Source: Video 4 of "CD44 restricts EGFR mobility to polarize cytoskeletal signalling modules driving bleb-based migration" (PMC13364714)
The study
The authors squeeze A375M2 human metastatic melanoma cells to a height of 3 µm between surfaces coated with PLL-g-PEG, so that they can hardly adhere, film them live, and test what growth factor receptor signalling does in cells that move using blebs. They sort cells by the shape, number and lifetime of their blebs: small round ones, or elongated ones that are multiple or single, short-lived or lasting over 25 min ("leader blebs").

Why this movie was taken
It is the knockdown test for the EGF receptor, EGFR. Four panels, each labelled. Left: cells given non-targeting control siRNA (control siRNA 1 top, control siRNA 2 bottom). Right: cells given siRNA against EGFR (siRNA 1 top, siRNA 2 bottom, two different sequences). Compare left with right within each row. Phase contrast, no fluorescent marker. One image per minute; the printed clock runs from 0 to 50 min. Scale bar 25 µm.

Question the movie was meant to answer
Does lowering EGFR change the blebs these confined cells make, or how the cells move?

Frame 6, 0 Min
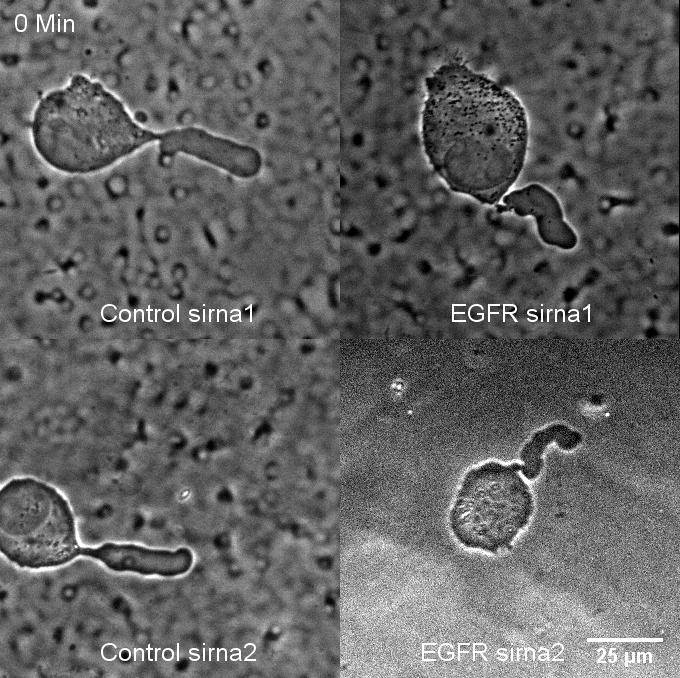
These melanoma cells, squeezed to 3 µm between surfaces they can barely grip, push out blebs instead of spreading lamellipodia. From other work, actomyosin contraction pressurises the cytoplasm, and membrane bulges where it detaches from the cortex or the cortex weakens. In a stable leader bleb, cortical actin flows from tip to neck, where myosin II concentrates, and friction against the confining surfaces turns that flow into movement, with the cell body towed behind. EGFR could feed into this by tuning contractility, cortical actin or membrane–cortex linkage; the knockdown asks whether bleb shape, bleb persistence or migration depends on it.

All four cells are already polarised, each with one large elongated bleb joined to a rounded body through a narrow neck, probably a contractile constriction. The neck separates two compartments: nucleus (clearest in control 2 and EGFR siRNA 1) and granular organelles stay in the body, while the blebs look mostly smooth, as expected for organelle-poor cytosol. So the EGFR-siRNA cells can still hold an elongated bleb, although residual receptor is possible. Control blebs are nearly straight and roughly 35 µm long; the EGFR-siRNA blebs are bent and somewhat shorter, perhaps from uneven cortical tension or buckling. One frame cannot show lifetime or motility, so none can yet be called a leader bleb.

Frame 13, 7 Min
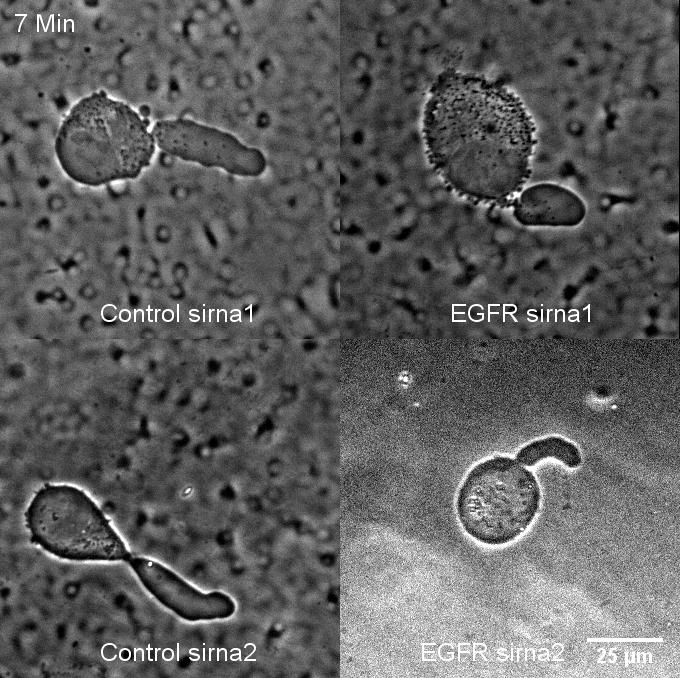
The control cells turn their blebs into forward movement, while the EGFR-siRNA cells mostly reshape theirs. In control 2 the bleb first lengthens and its neck widens until about 4 min, letting granular organelles into the widened stretch; the neck is tight again by 5 min as the body is drawn forward. The neck gains about 18 µm and the body about 11 µm, so the body is left tapering toward its bleb. Probably cytoplasm flows into the bleb, then cortical flow gripping the surfaces tows the body. Control 1's bleb broadens but its tip gains little ground; its body moves about 8 µm and rounds up behind the neck, perhaps pulled in by contraction there.

The EGFR siRNA 1 bleb swings and rounds into a short, broad oval of unchanged area (about 255–260 µm²), so it redistributes its cytosol rather than losing it, while small knobs multiply along the body edge, perhaps small blebs. Its body centre shifts about 4 µm, mainly because the trailing end withdraws. The siRNA 2 bleb straightens and extends from about 27 to 32 µm in two minutes, then shortens to roughly 23 µm and re-bends; its body does not move once debris drift is allowed for. So both knockdown cells can still reshape a bleb, and one extends it, with little or no towing. Weaker cortical flow or poor force transmission could explain this. Control 2's bleb now curves too, so bending is not specific to knockdown, and seven minutes is too short to judge persistence.

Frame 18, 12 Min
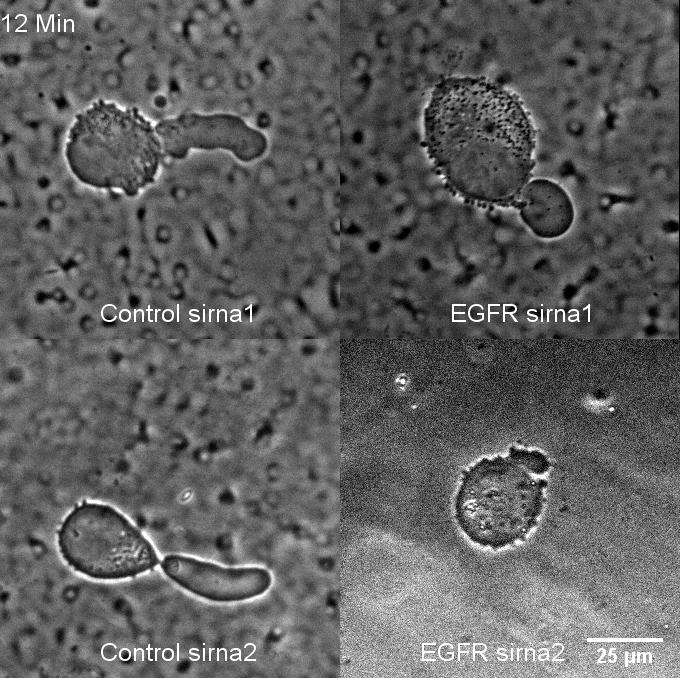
Control 2's leader-like bleb keeps towing the cell, while both EGFR-siRNA cells lose the elongated form. Control 2's neck and the body behind it each advance about 10–12 µm in five minutes. The bleb bends and its tip swings, but the neck stays tight, so bending need not stop migration; the tip goes farthest at 11 min and has drawn back about 5 µm by 12 min as the bleb begins to thicken. Probably sustained cortical flow pushes against the confining surfaces until then. Control 1 moves less: its body creeps forward about 4 µm while the bleb tip stalls, buckling only in the last minute, and its body margin carries many small blebs.

The two knockdown cells lose elongation differently. EGFR siRNA 1's bleb rounds from an oval into a near-circle without advancing, and its area stays near 260 µm², so the cytosol stays in the bleb. The siRNA 2 bleb retracts steadily to a ruffled stub, its area falling from about 125 to 60 µm² while the body outline gains a similar amount, so its cytosol probably returns to the body. From about 10 min that body becomes studded with small blebs, perhaps as the returned pressure escapes through many weak sites. Since control 1 also has rim blebs, these are not specific to knockdown; the loss of elongation is the stronger difference so far.

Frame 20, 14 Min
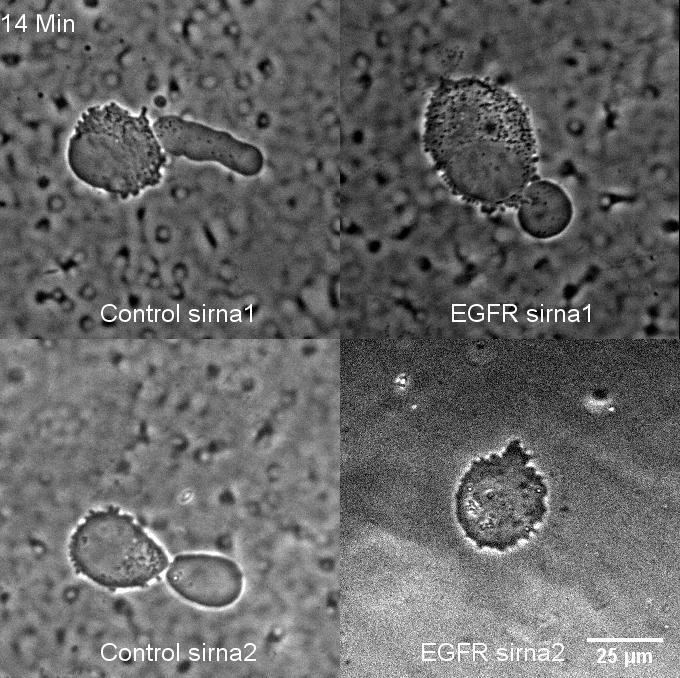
Control 2 stops extending and its elongated bleb contracts along its length, so shortening is not unique to EGFR-siRNA cells. The tip pulls back about 9 µm while the neck and body still creep forward 3–4 µm. The bleb widens as it shortens, keeping roughly the same area behind a tight neck. At a fixed 3 µm height, this suggests that its cytosol is redistributed rather than driven back into the body. Probably cortical tension along the bleb now exceeds the flow that held it elongated. Small blebs multiply along the body edge, perhaps where contraction there opens weak cortical sites.

Control 1's bleb straightens and stays elongated, so its buckle was reversible, but the cell barely moves. EGFR siRNA 1's bleb rounds into a near-circle in place, and siRNA 2's stub shrinks to a small cluster of blebs on a stationary body. That loss of a distinct large bleb is the clearest contrast now; control 2's rounding weakens my earlier emphasis on lost elongation.

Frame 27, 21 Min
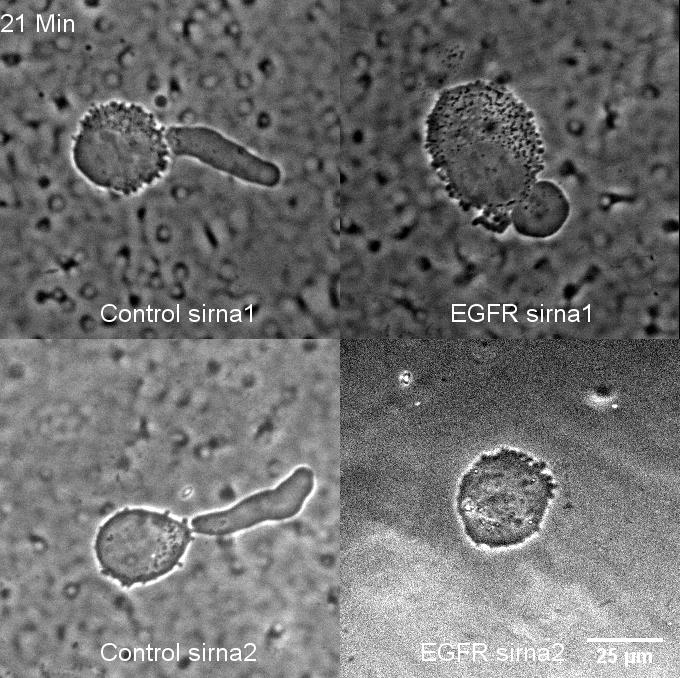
Control 2's bleb reverses its rounding by sending a new bleb out of its own far end. Within a minute a narrow protrusion appears there, and by the next minute the old rounded compartment has thinned to a stalk while the new lobe swells. Bleb area stays similar, so cytosol probably rushed through a local gap in the bleb's cortex, driven by the tension that had rounded it. The body's front is then drawn into a taper, before the body rounds up about 8 µm farther forward behind a bleb roughly 43 µm long. Its rim blebs become sparser, perhaps because pressure has dropped.

Control 1's bleb tip gains about 8 µm while its body creeps only 1–2 µm. EGFR siRNA 1 keeps a round, stalled bleb of unchanged area and grows a small cluster of blebs beside the neck. The siRNA 2 stub disappears by about 16 min, leaving a stationary body with only small rim blebs. The contrast is now the ability to renew elongation: control 2 does so, while neither EGFR-siRNA cell has yet.

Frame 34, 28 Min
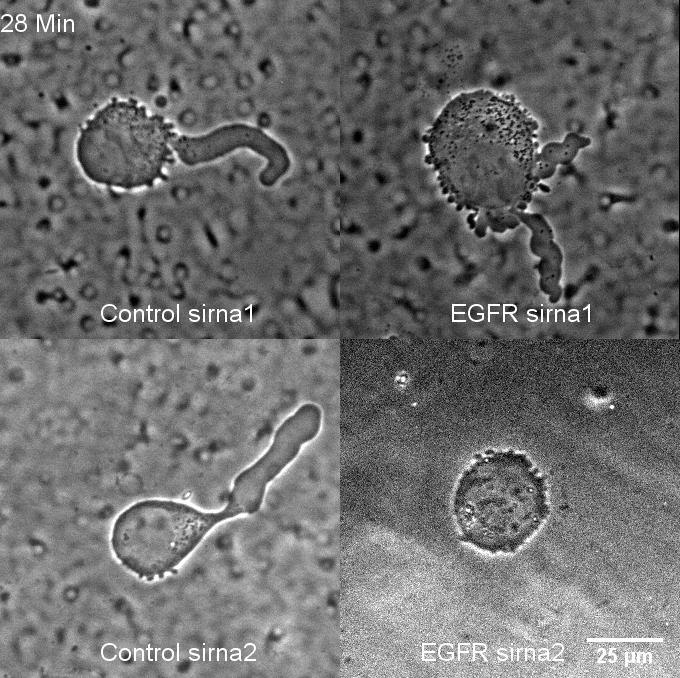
EGFR siRNA 1 now makes elongated blebs again, so my last contrast, that only the control renewed elongation, no longer holds. Its stalled round bleb deflates between 23 and 27 min as neighbouring blebs inflate along the body edge. Pressurised cytosol probably shifts into competing outlets. By 28 min it has a beaded bleb about 30 µm long and a shorter, ragged one to the side, yet its body stays nearly in place. The beading suggests uneven cortical tension. The siRNA 2 cell still makes only small rim blebs.

Both controls have kept a large bleb beyond 25 minutes, meeting the leader-bleb lifetime, although control 2 remodelled its bleb. Lifetime alone does not ensure speed: control 1's bleb swings and curls while its body creeps 1–2 µm. Control 2's bleb base advances roughly 14 µm but its body only about 5 µm, so the body front stretches into a thin taper, evidence of towing. The contrast is now one persistent bleb against replaced, multiple or absent ones.

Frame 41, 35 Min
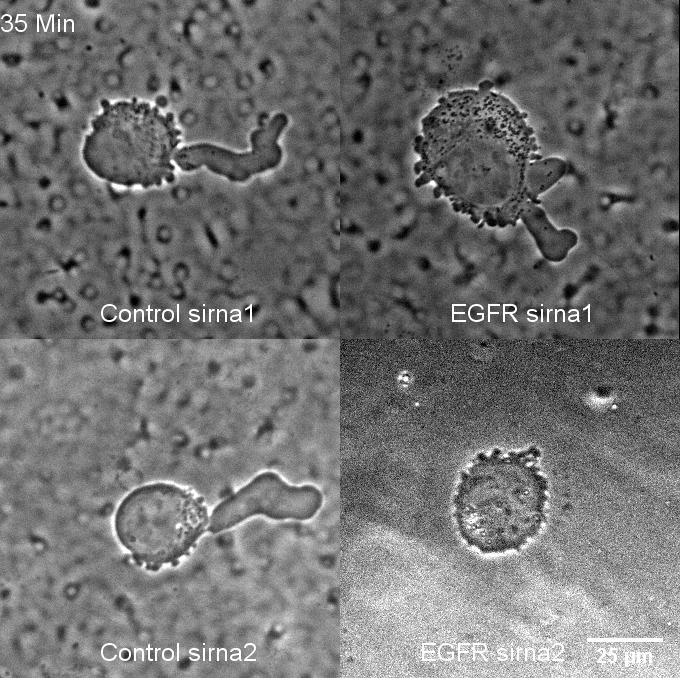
Control 2's body rounds up and its stretched front recoils, so little of the last advance is kept. Within two minutes the taper collapses: the bleb base slides back roughly 10 µm while the body's centre moves forward only 2–3 µm. This qualifies my earlier towing reading, since tension linked bleb and body but the bleb's hold on the surfaces probably gave way before the body followed. From 31 to 34 min the base broadens against a body edge crowded with small blebs and the body stalls; the neck narrows again by 35 min. Perhaps the constriction that separates the two compartments had relaxed. The bleb shortens slightly, re-extends and swings, staying single and about 43 µm long. Control 1 also keeps its single bleb, whose tip flips from one side to the other while the body creeps about 2 µm.

EGFR siRNA 1 keeps two outlets: its beaded bleb smooths and shortens to roughly 20 µm with a swollen tip, and the ragged one becomes a short wedge. Pressure perhaps still splits between them, and the body gains no ground. The siRNA 2 cell only cycles small rim blebs in place. Bleb number and persistence separate the pairs better than speed, which is now low even in the controls.

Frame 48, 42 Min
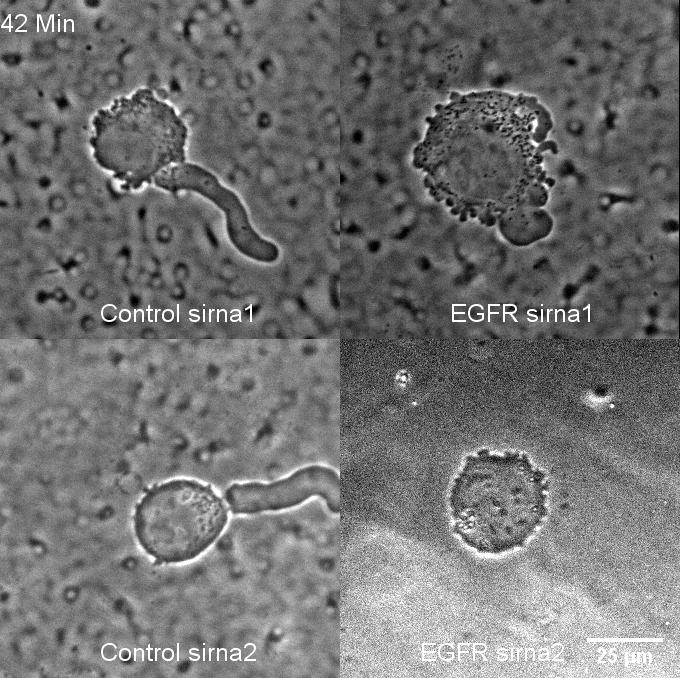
Control 2's bleb now pulls its body forward and keeps the gain. By 39 min the body front is drawn into a teardrop at the tight neck; a minute later the rear catches up while the neck holds its new position. The body ends about 6 µm farther along, so the grip failure I inferred at 35 min was probably temporary. Its bleb has left the field, so its full length is unknown.

Control 1's single bleb swings sharply and remains near 50 µm long. A waist splits off a distal lobe at 37 min, then disappears as the bleb straightens, while the neck slides along the body edge. Local cortical contraction could bend it, but most of this activity goes into turning: the body moves only about 3 µm.

EGFR siRNA 1 loses elongation again: its longer bleb shortens into a broad lobe beside a smaller one, and thin, curved protrusions appear farther along the edge, perhaps more competing outlets. Its body stays put. The siRNA 2 cell still makes only rim blebs.

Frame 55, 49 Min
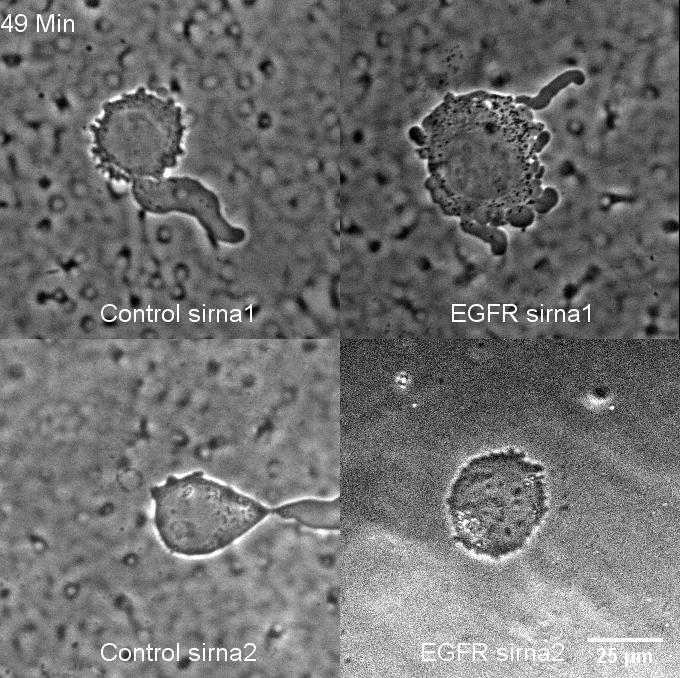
Control 2's bleb tows the body again, now mostly after 45 min. The neck advances about 14 µm but the rear only about 6 µm, so the body stretches into a teardrop behind a thread-thin junction. Tension therefore passes through the neck into the body, and the rear's slower advance probably reflects drag; whether the body will recoil as it did by 35 min is unknown. Control 1 keeps its single bleb, but its attachment slides along the body edge, and after 47 min it shortens to about 40 µm and thickens while the body stays put.

EGFR siRNA 1's broad lobe breaks down as thin blebs appear and retract within minutes around the body, including one on the opposite side. By 49 min it has a bleb about 25 µm long and a shorter one elsewhere. Pressure probably finds changing weak sites without one stable front, and the body goes nowhere. The siRNA 2 cell still makes only rim blebs. These four cells suggest that EGFR knockdown impairs bleb persistence and dominance more than elongation itself; the speed difference rests mainly on control 2.

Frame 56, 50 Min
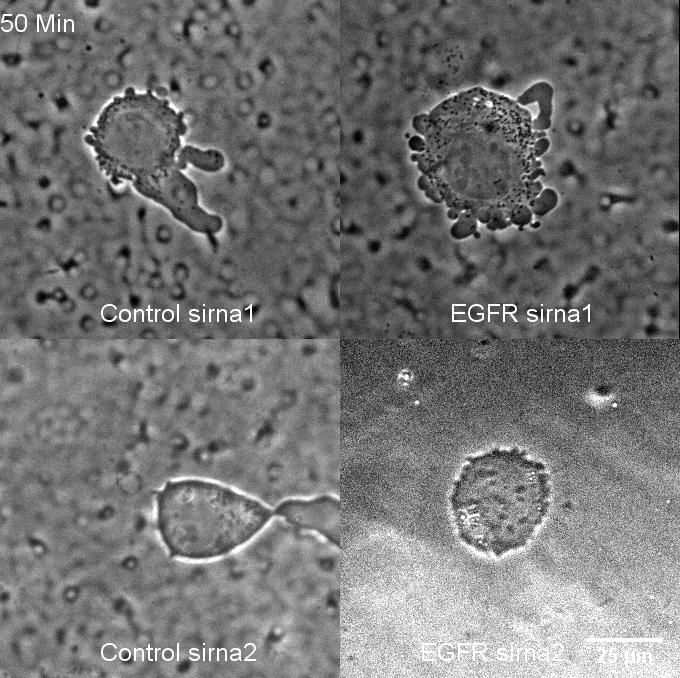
Control 1 opens a second outlet, so its single-bleb state ends in the last minute. A new bleb about 15 µm long grows from the body edge beside the old bleb's base, while the old one shortens from roughly 40 to 30 µm and its tip draws back. Pressurised cytosol is probably redistributed through a new weak site in the cortex. Competing outlets are therefore not unique to EGFR knockdown, which softens my 49 min contrast.

Control 2 holds its stretch without recoiling: neck and rear both advance about 1 µm, and the rear loses most of its rim blebs, perhaps because the cortex there is under steady tension.

EGFR siRNA 1's longest bleb folds back toward the body, its other elongated bleb shortens to a round knob, and round blebs crowd the rim without moving the cell. The siRNA 2 cell shifts only with the debris. Persistence of one dominant bleb over the whole movie still separates the pairs, but four cells cannot establish the effect.

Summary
Confined A375M2 cells probably use actomyosin pressure to drive cytosol into blebs. Most organelles stay in the body. All four cells start with one elongated bleb. Control 2 migrates best: its neck advances about 60 µm and its body about 55 µm, in episodes of bleb extension followed by body stretching and catch-up. Half of the body's advance comes in the first 14 min. Its bleb rounds at 14 min, renews itself from the tip by 21 min, slides back after 28 min, leaves the body stalled until about 38 min, then tows again to 50 min. Control 1 moves its body about 18 µm, 12 of them by 12 min; its large bleb then mainly bends and turns, and a second bleb appears at 50 min.

EGFR siRNA 1 rounds its bleb by 12–14 min without losing bleb area, empties it into new blebs from 23 min, has two elongated blebs by 28 min, loses their elongated form by 42 min, then cycles short-lived blebs. Its body centre shifts about 7 µm, mostly in the first 7 min and mainly because the trailing end withdraws. EGFR siRNA 2 briefly extends its bleb, retracts it to a stub by 12 min and has only rim blebs after about 16 min; its body moves less than 2–3 µm.

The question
Partly. In these cells, EGFR knockdown goes with loss of one large, persistent bleb and with less travel (about 7 and 2 µm, against 18 and 55 µm). Frames 12, 28 and 42 min show the bleb difference best: both controls keep one dominant bleb beyond 25 min, while EGFR siRNA 1 has a round bleb, then several outlets, and siRNA 2 has a stub, then none. Frames 0 and 28 min show that elongation remains possible after knockdown. The movement effect is less secure, because control 1 gains only about 6 µm after 12 min and has two blebs at 50 min. From other work, only about 40% of confined, non-adherent A375 cells migrate rapidly toward their large bleb (PMC4522647), so a slow control is not surprising. Two sequences giving the same direction of change help, but one cell each, unknown residual EGFR and no rescue prevent a firm conclusion. The mechanism is not tested.

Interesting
1. Rounding does not by itself end a bleb; what follows may matter more. Control 2's bleb (about 340 µm²) and EGFR siRNA 1's (about 260 µm²) both round at nearly constant area. Control 2's then sends a new lobe from its own far end within a minute, while siRNA 1's stalls for about ten minutes and empties as new blebs form on the body. A bleb may restore its front by rupturing its own cortex. The events are clear, the mechanism and any link to EGFR a guess. Test: film membrane and F-actin, and ablate the tip cortex of rounded blebs in both conditions.

2. Neck geometry may set towing efficiency. Control 2 advances mostly with a tight neck and stalls while its bleb base is broad (31–34 min); control 1 slows after its base broadens and later slides along the body edge (42 min). But control 2 also widens its neck just before its first advance (2–4 min), and two cells cannot separate cause from coincidence. Low to moderate confidence in the association, low in causation. Test: correlate neck width and sliding with body speed in many cells, with local myosin inhibition.

3. The EGFR siRNA 2 cell spreads as well as swallowing its bleb. Its body outline grows from about 575 to 840 µm², although the bleb covered only about 155 µm². Return of the bleb accounts for the growth to about 14–16 min; roughly 100 µm² is added later, while control 1's total outline does not grow. In the same study's inhibitor movie, single cells given erlotinib or lapatinib also enlarge by more than the bleb they lose. This could mean swelling, flattening, cell damage or a change in gap height. Moderate confidence in the area change, low in its cause. Test: measure cell volume, viability and chamber height during bleb loss, in control and knockdown cells.

